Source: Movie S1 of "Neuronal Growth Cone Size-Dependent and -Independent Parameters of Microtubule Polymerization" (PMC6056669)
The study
The authors culture dorsal root ganglion (DRG) neurons from adult mice, with or without the microtubule-associated protein MAP1B, and use automated tracking to ask how microtubule polymerization relates to growth cone shape and migration.

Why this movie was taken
It is an example of the raw imaging and its segmentation, in one wild-type growth cone on poly-lysine and laminin. Neurons carry a YFP-EB3 transgene; EB3 binds the plus ends of growing microtubules, seen as bright "comets", while dim cytoplasmic YFP fills the growth cone. Top panel: raw spinning-disc fluorescence. Bottom panel: segmentation of the same field, with growth cone boundary (dark blue), growth cone front (cyan), midline (magenta), centroid (green x), and detected comets (red outlines, yellow ID numbers). 33 frames, 2 s apart, printed clock 0 to 64 s. Scale bar 10 µm.

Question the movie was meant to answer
Where in the growth cone do microtubule plus ends grow, in which direction and for how long, and does the growth cone outline change over about one minute?

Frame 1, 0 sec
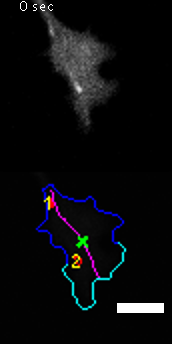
This growth cone is the motile tip of an adult mouse sensory axon, which enters at the narrow neck and spreads into a lobed sheet about 25 µm long. In growth cones generally, bundled axonal microtubules enter the central domain, while the actin-rich periphery protrudes and its retrograde flow pushes back many microtubules that try to explore it. Microtubules that do get through can support transport and help stabilise a direction of advance. EB3 recognises the nucleotide state of recently added tubulin, so a comet marks a plus end that is growing; paused, shrinking and stable microtubules go unseen. Tracking comets therefore tests where and how long polymers grow, and whether the outline changes with them.

Only two growing ends are detected now. Comet 1 sits in the neck, where microtubules come in from the axon. Comet 2 lies beyond the centroid, near the base of the distal projection; its brightest part is distal with a fainter tail toward the axon, so it is probably growing forward, though one frame cannot prove direction. The side lobes hold diffuse YFP but no comet. The cell has several protrusions separated by a deep notch, and whether any is advancing is still unknown.

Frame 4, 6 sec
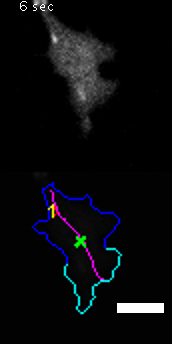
Both growing microtubules extend away from the axon, which supports the earlier guess that comet 2 was growing forward. Comet 1 moves nearly 1.8 µm down the neck to the entrance of the growth cone, roughly 0.3 µm/s. That fits plus-end-out microtubules, the usual orientation in axons; it is faster than the mean of about 0.09 µm/s reported for EB3 comets in other cultured adult DRG neurites (PMC12876149), though culture and tracking differ.

Comet 2 advances at a similar pace toward the distal projection until 4 s, then its EB3 signal weakens to a diffuse streak and the tracker drops it by 6 s. The leading edge of that streak still lies about 0.7 µm beyond the 4 s spot, so the polymer probably kept growing with a weaker cap or tilted partly out of focus. A lost track therefore does not prove that growth ended.

The distal projection has thinned behind a small knob, and its tip may have gained under 1 µm, close to the outline's uncertainty. The rear-side spike outlined at 4 s has mostly gone by 6 s, so the cell has not clearly advanced.

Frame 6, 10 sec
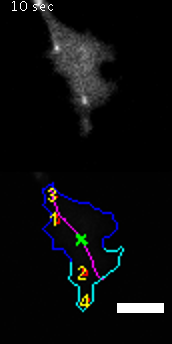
The microtubule marked by comet 2 still has its growing end. EB3 gathers there again by 8 s, farther on than the diffuse streak, under the same ID; its cap had probably thinned or left focus briefly. It then holds position at the base of the distal projection from 8 to 10 s while its signal sharpens. Slow growth against dense actin could explain this, but one interval cannot establish a pause.

Comet 1's microtubule crosses into the growth cone body along one margin, covering about 2 µm in 4 s, with a longer step before 8 s than after. Farther back, bright EB3 patches have come into view in the axon behind the neck, possibly the next growing ends.

Comets 3, in the neck, and 4, in the distal knob, are weaker evidence. Comet 3 barely moves, and the knob's diffuse YFP was present before comet 4 was called, so local cytoplasm could account for it.

That knob does gain roughly a fifth in YFP and its tip about 0.6 µm, so cytoplasm may be filling the projection slightly, but this is too small to call forward movement of the cell.

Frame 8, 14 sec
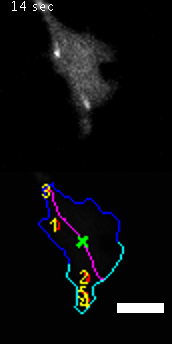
Both clear microtubules keep growing away from the axon, but in uneven steps. Comet 1's plus end gains about 1.3 µm along the margin by 12 s, one of its fastest steps, then hardly moves by 14 s, although EB3 there stays bright with a tail toward the neck. A retained cap suggests brief slowing, not a switch to shrinkage.

Comet 2 does the reverse: it creeps until 12 s, then advances about 0.7 µm, so its hold at the projection base was temporary. Its long axis now slants toward the neighbouring lobe, so this polymer may be bypassing the projection, perhaps deflected by actin.

Comet 3's mark shifts toward the axon without a distinct EB3 spot, and new comet 5 lies beside comet 4 in the projection's diffuse YFP; neither is good evidence of polymer growth. The EB3-bright patches in the axon edge closer to the neck.

The cell has not filled its notch: the traced outline bridges it from 12 s, but the notch persists in the YFP signal. The distal projection keeps its length, so growth cone advance is still not evident.

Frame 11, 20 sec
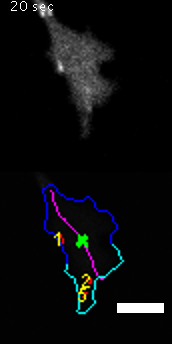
The two established microtubules now diverge. Comet 1's polymer resumes fast growth along the margin, gaining about 3 µm in 6 s (roughly 0.5 µm/s), with its longest step between 16 and 18 s. Its EB3 stays compact, so the slowing by 14 s was brief and the cap was kept, as suggested.

Comet 2's polymer creeps under 1 µm at the projection base while its EB3 fades to a faint streak by 20 s. That fits slowing and cap loss, perhaps against dense actin, but its earlier recovery means defocus or another rebound cannot be excluded.

The EB3 patches seen farther up the axon have reached the region just behind the neck and now resolve into two spots side by side at 20 s. Their steady approach makes them probable growing ends on their way into the growth cone, still outside the segmented area and so uncounted.

Comets 3 and 4 are no longer detected, neither having shown sustained growth; comet 5 still lacks a distinct spot. The knob slims and loses about a quarter of its YFP, so the slight filling seen earlier reverses; the projection does not lengthen, and the traced extension at 18 s reverses by 20 s.

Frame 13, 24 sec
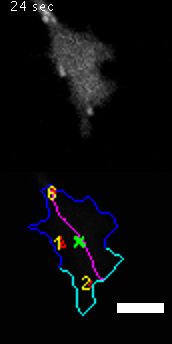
At least two more microtubules are now growing into the growth cone. The paired EB3 spots in the axon both move down the neck in 4 s, the leading one by about 1.9 µm (roughly 0.5 µm/s) and the one nearer the margin taken by comet 1 by about 1.3 µm, supporting the guess that they were growing ends. A third spot trails just behind them by 24 s. Only the leading one is called, as comet 6 from 22 s, so the count still underestimates polymer entry.

Comet 2's microtubule rebounds again: its EB3 stays faint at 22 s, then regathers by 24 s about 0.6 µm farther on, at the corner between projection and lobe. Its fading was therefore not lasting cap loss; repeated stalling probably reflects resistance from peripheral actin, though focus may contribute. A faint EB3 spot also flickers behind it, in the body, at 20–22 s and nearly vanishes by 24 s.

Comet 1's polymer slows to about 0.3 µm/s along the margin, and its EB3 stretches and then dims, consistent with slower tubulin addition.

Comet 5 disappears from detection without having shown growth. The rear-side spike traced again from 22 s has only very faint YFP, perhaps a thin filopodium; the distal projection has not lengthened.

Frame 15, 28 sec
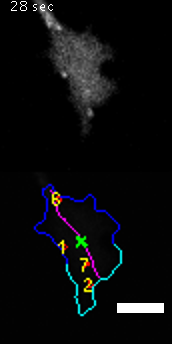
The microtubule ends in the neck are still growing quickly, while those deeper in the growth cone have slowed. Comet 6 covers about 2 µm in 4 s (roughly 0.5 µm/s) and reaches the entrance of the growth cone body. Its unlabelled neighbour on the margin side gains about 1.3 µm and falls behind, and the third end close behind that one gains about 1.1 µm, so these polymers are adding tubulin at separate rates.

Comet 1's plus end gains only about 0.5 µm along the margin. Its EB3 is faint at 26 s and compact again by 28 s, so, like comet 2, it kept or regained its cap. Comet 2 creeps about 0.4 µm at the corner beside the distal projection yet keeps its EB3, which fits a growing end held back by peripheral actin. Retrograde flow alone would offset little growth if it is near the 0.05 µm/s measured in other growth cones (PMC9917429).

Comet 7 appears just behind the projection base as a faint spot that barely shifts, close to where a spot flickered at 20–22 s. Its return there favours a real end with a weak cap, rescued or drifting through focus, over uneven cytoplasmic YFP.

The cell has not advanced: the projection keeps its length, and the notch remains in the YFP although the trace bridges it at 26 s.

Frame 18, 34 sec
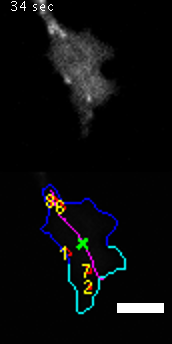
The microtubule behind comet 7 is a genuine growing end. Its EB3 sharpens into a compact spot by 32 s and moves about 1.4 µm toward the distal projection in 6 s (roughly 0.2 µm/s), which uneven cytoplasm would not do. Its origin, by rescue, nucleation or entry into focus, stays unresolved.

Comet 2's plus end, ahead of it, stays at the base of the projection, and its EB3 weakens by 34 s. The two polymers share a region but not a state, so local resistance or the state of each cap probably matters.

Comet 1's end pauses until 30 s, then gains about 1.2 µm along the margin. In the neck, comet 6 advances about 1.8 µm, nearly all after 30 s. The mark called comet 8 from 30 s covers both ends that follow it: they merge into one bright patch, then split by 34 s, one heading into the body behind comet 6 and the other keeping to the margin that comet 1 followed. Three polymers, not two, have therefore entered together.

The projection still has not lengthened; the notch persists, and the rear-side spike traced at 30 s is transient.

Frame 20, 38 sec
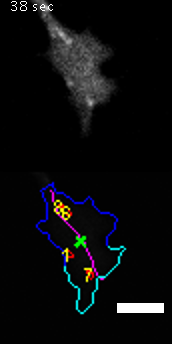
The growing ends entering the body keep moving while the oldest distal one drops out. Comets 6 and 8 each advance about 2 µm into the growth cone body (roughly 0.5 µm/s), still close together and almost in line, so these polymers probably follow the same microtubule bundle or track. The third end, on the margin, does not keep up: it hardly moves until 36 s, and its EB3 is only faint by 38 s, so that polymer has probably slowed with a weakened cap.

Comet 2's EB3 is only a small spot in the proximal part of the projection at 36 s, and no spot remains there by 38 s. After repeated stalling, that end has probably lost its cap and paused or begun to shrink, though its earlier rebounds mean defocus or recovery remain possible. Comet 7's EB3 spreads out at 36 s, then regathers brightly about 1 µm farther on, at the mouth of the projection where comet 2 slowed at 14–18 s and roughly 2 µm short of its last spot; whether comet 7 meets similar resistance is untested. Comet 1's end gains under 1 µm and dims.

The projection keeps its length. The marginal spike traced at 36 s is gone by 38 s, and the sharper lobe corner is too faint to establish protrusion.

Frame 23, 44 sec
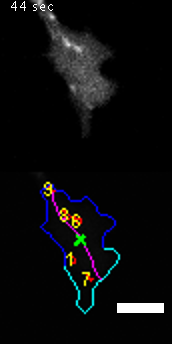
The axon is still sending growing microtubules into the growth cone while the distal ones slow down. Comets 6 and 8 each gain about 2.6 µm through the body (roughly 0.4 µm/s), and the distance between them stays near 2.2 µm throughout, as expected of two polymers growing at matched rates along one track. Comet 6's step shortens between 40 and 42 s but neither end stops, so nothing here shows that they are mechanically linked. Comet 6 begins to bear away from the midline toward the proximal lobe.

The end that entered with them on the margin only creeps, with EB3 flickering near the detection limit, so it has stalled without clearly being lost.

Comet 9 enters the neck as a sharp EB3 spot at 42 s and advances about 1 µm by 44 s, so it is a genuine growing end.

Comet 7 creeps under 1 µm at the projection base while its EB3 fades, much as comet 2 did there; comet 2 has not returned. This is consistent with local resistance, perhaps from actin. Comet 1's EB3 brightens at 40 s, then dims as its advance stops after 42 s.

The projection still has not lengthened and the notch persists.

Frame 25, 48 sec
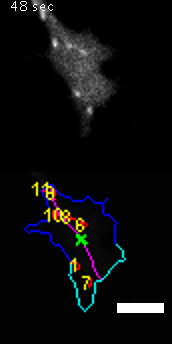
The distal growing ends recover while those in the proximal body slow. Comet 1's microtubule resumes steady growth along the margin, gaining about 1.8 µm (roughly 0.4 µm/s) as its EB3 brightens, so its halt was another pause. Comet 7's EB3 also regathers into a bright spot, and its end gains about 0.7 µm at the mouth of the projection. Resistance there is therefore at most partial: its fading did not mark lasting cap loss.

Comet 6 slows to roughly 0.3 µm/s and comet 8 to about 0.1 µm/s, and both dim, consistent with slower tubulin addition; the gap between them opens to about 3 µm.

Comet 10, called at 46 s, is the marginal end that entered beside comets 6 and 8 and had crept with faint EB3 since about 36 s. Its EB3 now gathers into a sharp spot where the faint one lay, and the end advances about 1.6 µm in 4 s along the path comet 1 followed. It had paused with a weak cap and then resumed growth, so it need not be a newly nucleated end. Comet 11 marks strong EB3 in the neck, while comet 9 fades to a diffuse mark.

The projection has not lengthened; the traced rear-side spike has only very faint YFP, and the notch persists despite being bridged at 48 s.

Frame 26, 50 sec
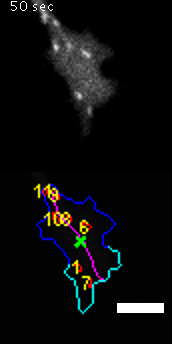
The growth cone now holds several growing plus ends at once, and the two polymers that shared a track have separated in state. Comet 6's EB3 brightens and its end advances about 0.9 µm toward the proximal lobe, so its dimming by 48 s was temporary. Comet 8 stays dim and nearly still, consistent with a pause or weakened cap, and now lies more than 4 µm behind. Sharing a path into the body therefore did not tie their growth together.

Comet 10 gains about 0.7 µm along the margin (roughly 0.4 µm/s), so its recovery from the long pause is holding. In the neck, comet 9's EB3 sharpens again as it moves inward beside comet 11, so its diffuse mark did not mean growth had ended. Comet 1 advances about 0.6 µm, while comet 7 dims and hardly moves at the projection mouth, still consistent with partial resistance there.

The projection keeps its length. The traced rear-side spike disappears and the notch is outlined again, but the YFP silhouette barely changes, so neither is clear cell movement.

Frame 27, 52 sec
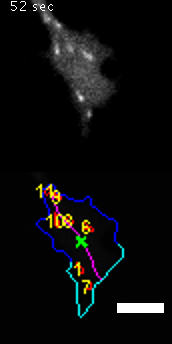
Nearly all the tracked microtubules now grow at once, each plus end moving about 0.5–0.9 µm away from the axon in 2 s. The notch and lobes stay in place, so drift of the whole cell does not explain this shared movement; the polymers are probably all in a growth phase together, though one interval cannot show coordination.

Comet 7's end makes the most informative move, gaining about 0.8 µm into the proximal part of the distal projection after hardly moving before. It reaches the depth at which comet 2's EB3 was last seen at 36 s, so the projection's mouth slows ends but has let two through, perhaps where actin loosened or left a gap. Comet 8 edges forward but stays dim, so its near-halt was probably a pause. The EB3 of comets 6 and 10 stretches along their paths although neither end has clearly sped up; in other cells comet length follows recent growth speed only loosely (PMC8606533).

The projection's traced tip extends slightly, but its YFP does not clearly follow, and the notch is again bridged only by the trace. Microtubule entry has not yet produced visible advance.

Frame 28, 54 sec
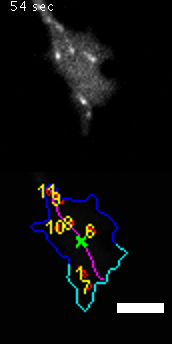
Growth continues in the body, but the microtubules no longer all advance together, so the shared surge at 52 s did not last and was probably coincidence. Comet 8's EB3 sharpens from a diffuse patch into a distinct spot and its end gains about 0.4 µm, so its polymer had paused and kept or rebuilt its cap. Comet 10's stretched EB3 becomes compact while its end keeps moving along the margin, and comet 6 continues toward the proximal lobe.

Comet 7 has almost stopped again just inside the projection and its EB3 dims, at the same depth where comet 2 came to rest and was lost. Two ends stopping at one place, about 4.5 µm short of the projection's tip, suggests local resistance, probably from actin, more than chance pausing. Comet 1's microtubule, by contrast, extends about 0.9 µm with a bright, elongated EB3 streak and closes to roughly 3 µm behind it, approaching the region where comets 2 and 7 stalled.

The projection's traced extension reverses while its YFP tip stays put, so there was no real protrusion then or retraction now.

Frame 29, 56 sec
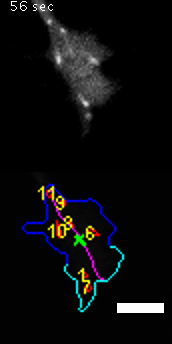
Growing microtubules are still spreading through the body, and the end nearest the projection is still being held back. Comet 6's polymer gains about 0.6 µm and nears the notch-side edge of the proximal lobe, while comet 10's EB3 draws out into a longer streak along the margin as its end advances about 0.9 µm, keeping the steady pace it has held since 46 s. Comet 8's EB3 fades to a faint patch again, so its recovery at 54 s was brief.

Comet 7 creeps only about 0.2 µm inside the projection, while comet 1 gains about 0.7 µm behind it and narrows the gap to about 2.6 µm. Their unequal pace fits resistance centred on the projection. In the neck, comets 9 and 11 sharpen into compact spots and move inward, so the axon keeps supplying growing ends.

The rear-side spike is traced about 2 µm longer over barely visible YFP. Its return at one site supports a thin filopodium near the detection limit, but comet 10's microtubule passes its base without entering. The projection has not lengthened.

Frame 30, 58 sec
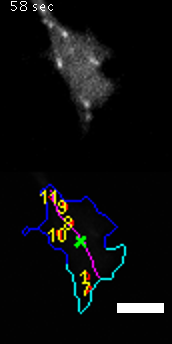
The microtubule behind comet 6 probably kept its growing end even though the tracker lost it. EB3 remains near the notch side of the proximal lobe as a more spread-out streak whose tip gains about 0.5 µm, which suggests slowing growth close to the margin and a signal too diffuse to be called.

Comet 1's end now gains only about 0.3 µm and its EB3 dims as it comes within about 2.6 µm of comet 7, which barely moves in the projection. That extends the slowing to a third polymer in this region, consistent with local resistance, though comet 1 has paused and recovered before.

Growth continues nearer the axon: comets 9 and 11 each advance about 0.8–1 µm, and another EB3 spot behind them is probably a new arriving end. Comet 10's end keeps its pace, gaining about 0.9 µm along the margin, while comet 8 stays faint and almost still.

The rear-side spike's trace collapses to a thread, but the YFP silhouette and projection length do not clearly change.

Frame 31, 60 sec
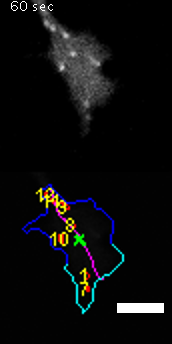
The microtubules nearer the axon keep growing while those at the projection stall. Comet 8's EB3 gathers from a faint patch into a sharp spot as its end moves 0.7–0.9 µm, so its dimness since 56 s was another pause rather than lasting cap loss. Comet 10's end gains about 0.9 µm along the margin. The spot trailing in the neck is now called as comet 12 and moves inward behind comets 11 and 9, confirming it as a new arriving end.

Comet 6's polymer, still uncalled, is close to stopping: its EB3 streak ends in a bright tip only about 0.3 µm farther on and less than 1 µm from the notch edge. Its steps have shortened over the last few seconds, as expected if the cell edge or the actin behind it resists the end, though the YFP cannot show which.

Comets 1 and 7 barely move and both dim, 2.5–3 µm apart. This strengthens the case for shared resistance, probably from actin, though EB3 there has rebounded before.

The notch is bridged and the rear-side spike enlarged only in the trace; the YFP silhouette and projection length are unchanged.

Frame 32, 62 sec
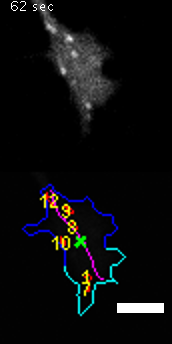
The microtubule behind comet 6 has probably lost its growing cap at the edge of the growth cone. Its EB3 streak, still bright-tipped beside the notch at 60 s, is gone at 62 s. Contact with the margin may have triggered shrinkage, though pausing or leaving focus would look the same, and other comets here have returned.

Comet 1's EB3 regathers into a bright spot and its end gains about 0.5 µm, so its stall was not lasting cap loss. Comet 7 stays dim and nearly still about 2.3 µm ahead, so only the polymer inside the projection remains stalled; the shared resistance I proposed is weaker evidence than it seemed.

Comets 9 and 10 each advance about 0.8 µm, while comet 8 keeps its EB3 but slows. In the neck, comets 11 and 12 blend into one elongated patch called as 12, so comet 11's loss is probably merging, not stopped growth.

The notch is outlined again, but the YFP silhouette and projection length hardly change.

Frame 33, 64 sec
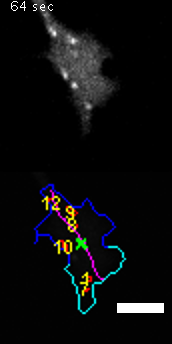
The growth cone probably gains one more growing end in its body while those near the projection stall again. A bright EB3 spot stands out on the margin about 3 µm ahead of comet 10, roughly 0.6 µm beyond a faint speck at 62 s. It is uncalled and probably marks a rescued, newly capped or refocused end on the route taken by comets 1 and 10; the shift fits forward growth, but one step in the last frame cannot prove it.

Comets 9 and 10 each gain about 0.9 µm, and the merged EB3 in the neck moves inward by about 1 µm. Comet 8 dims and stops, while comet 1 barely moves after its brief recovery and comet 7 remains a faint mark. Comet 6 has not returned, which fits cap loss without excluding defocus.

The rear-side spike shrinks only in the trace, and the projection and notch persist. Over 64 s, clear plus ends grew from the axon into the growth cone, with pauses and rebounds, yet the YFP area changed by only a few percent and the projection's tip ended within about 1 µm of its start. Microtubule entry was therefore not sufficient for visible protrusion on this timescale.

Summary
In this sensory growth cone, the axon supplies growing microtubules to a sheet that holds its overall shape. EB3 marks plus ends while they add tubulin, and nearly all clear ends moved away from the axon at about 0.2–0.5 µm/s, with pauses. Comet 1, in the neck at 0 s, followed one margin and reached the base of the distal projection by 64 s, roughly 18 µm if it was one polymer throughout. Comet 2 stalled repeatedly at the projection and was lost by 38 s; comet 7 entered at 52 s and stopped at nearly the same depth. Three ends came in together from about 20 s. Two crossed the body as comets 6 and 8, keeping about 2.2 µm apart until 44 s and then separating; comet 6 slowed near the notch and was lost by 62 s. The third crept along the margin with faint EB3 at 34–44 s, then resumed at about 0.4 µm/s as comet 10. Later ends kept arriving through the neck. EB3 often faded and regathered, so a dim comet did not mean growth had ended. The projection narrowed early, but the cell made no clear advance. Resistance from peripheral actin is a likely brake, though actin was not imaged.

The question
The movie answers this partly. Location and direction are clear: plus ends grow in the neck, along one margin, through the body toward the proximal lobe and just into the projection, almost all away from the axon (0, 24, 44, 56 and 64 s). Duration is less clear. Comet 1 lasted all 64 s with pauses, comet 6 was visible for about 40 s, and comet 10 can be followed for 44 s although it was called for only the last 18 s. Several tracks began before the movie or outlasted it, and defocus, merging and weak marks (comets 3–5) blur true lifetimes. The outline changed little. The projection's tip gained about 1 µm by 12–16 s as YFP filled it, then its YFP fell to below the starting level; the spike and notch flickered mainly in the trace, and the YFP area stayed within a few percent. An extending wild-type growth cone from the same study, filmed at the same interval, gained roughly 3 µm at its front in the same time, so such advance would have been visible here. One wild-type cell cannot link growth to migration or MAP1B.

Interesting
First, comets 2, 7 and 1 all slowed near the projection base, and comets 2 and 7 stopped within about 0.6 µm of each other, well short of its tip. Dense actin could hold polymers back there. Retrograde flow alone seems too weak: about 0.05 µm/s in other neurons (PMC9917429), several times slower than these ends grow. I am moderately sure of the slowing but unsure of the cause, since comets also paused elsewhere. Imaging F-actin with EB3, and mildly inhibiting myosin II or actin assembly, would test it.

Second, comets 1 and 10 took the same marginal route, and another spot appeared ahead of comet 10 at 64 s. In frog growth cones microtubules also tend to follow one another, along paths that match actin bundles (PMC3907036), so a microtubule or actin bundle may guide growth here. The shared route is clear; guidance is a guess. Labelling tubulin and actin alongside EB3, then cutting the bundle with a laser, would test it.

Third, called comets rose from two at 0 s to seven from 48 s and were still six at 64 s. Part of this is a real group of arrivals after about 20 s, but calls lagged behind entry: comet 10's end was in view over 20 s before it was called. Whether entry comes in bursts, perhaps before a change in shape, is uncertain because the movie is short. Longer recordings covering the axon, with manually checked counts and later outline changes, would test it.

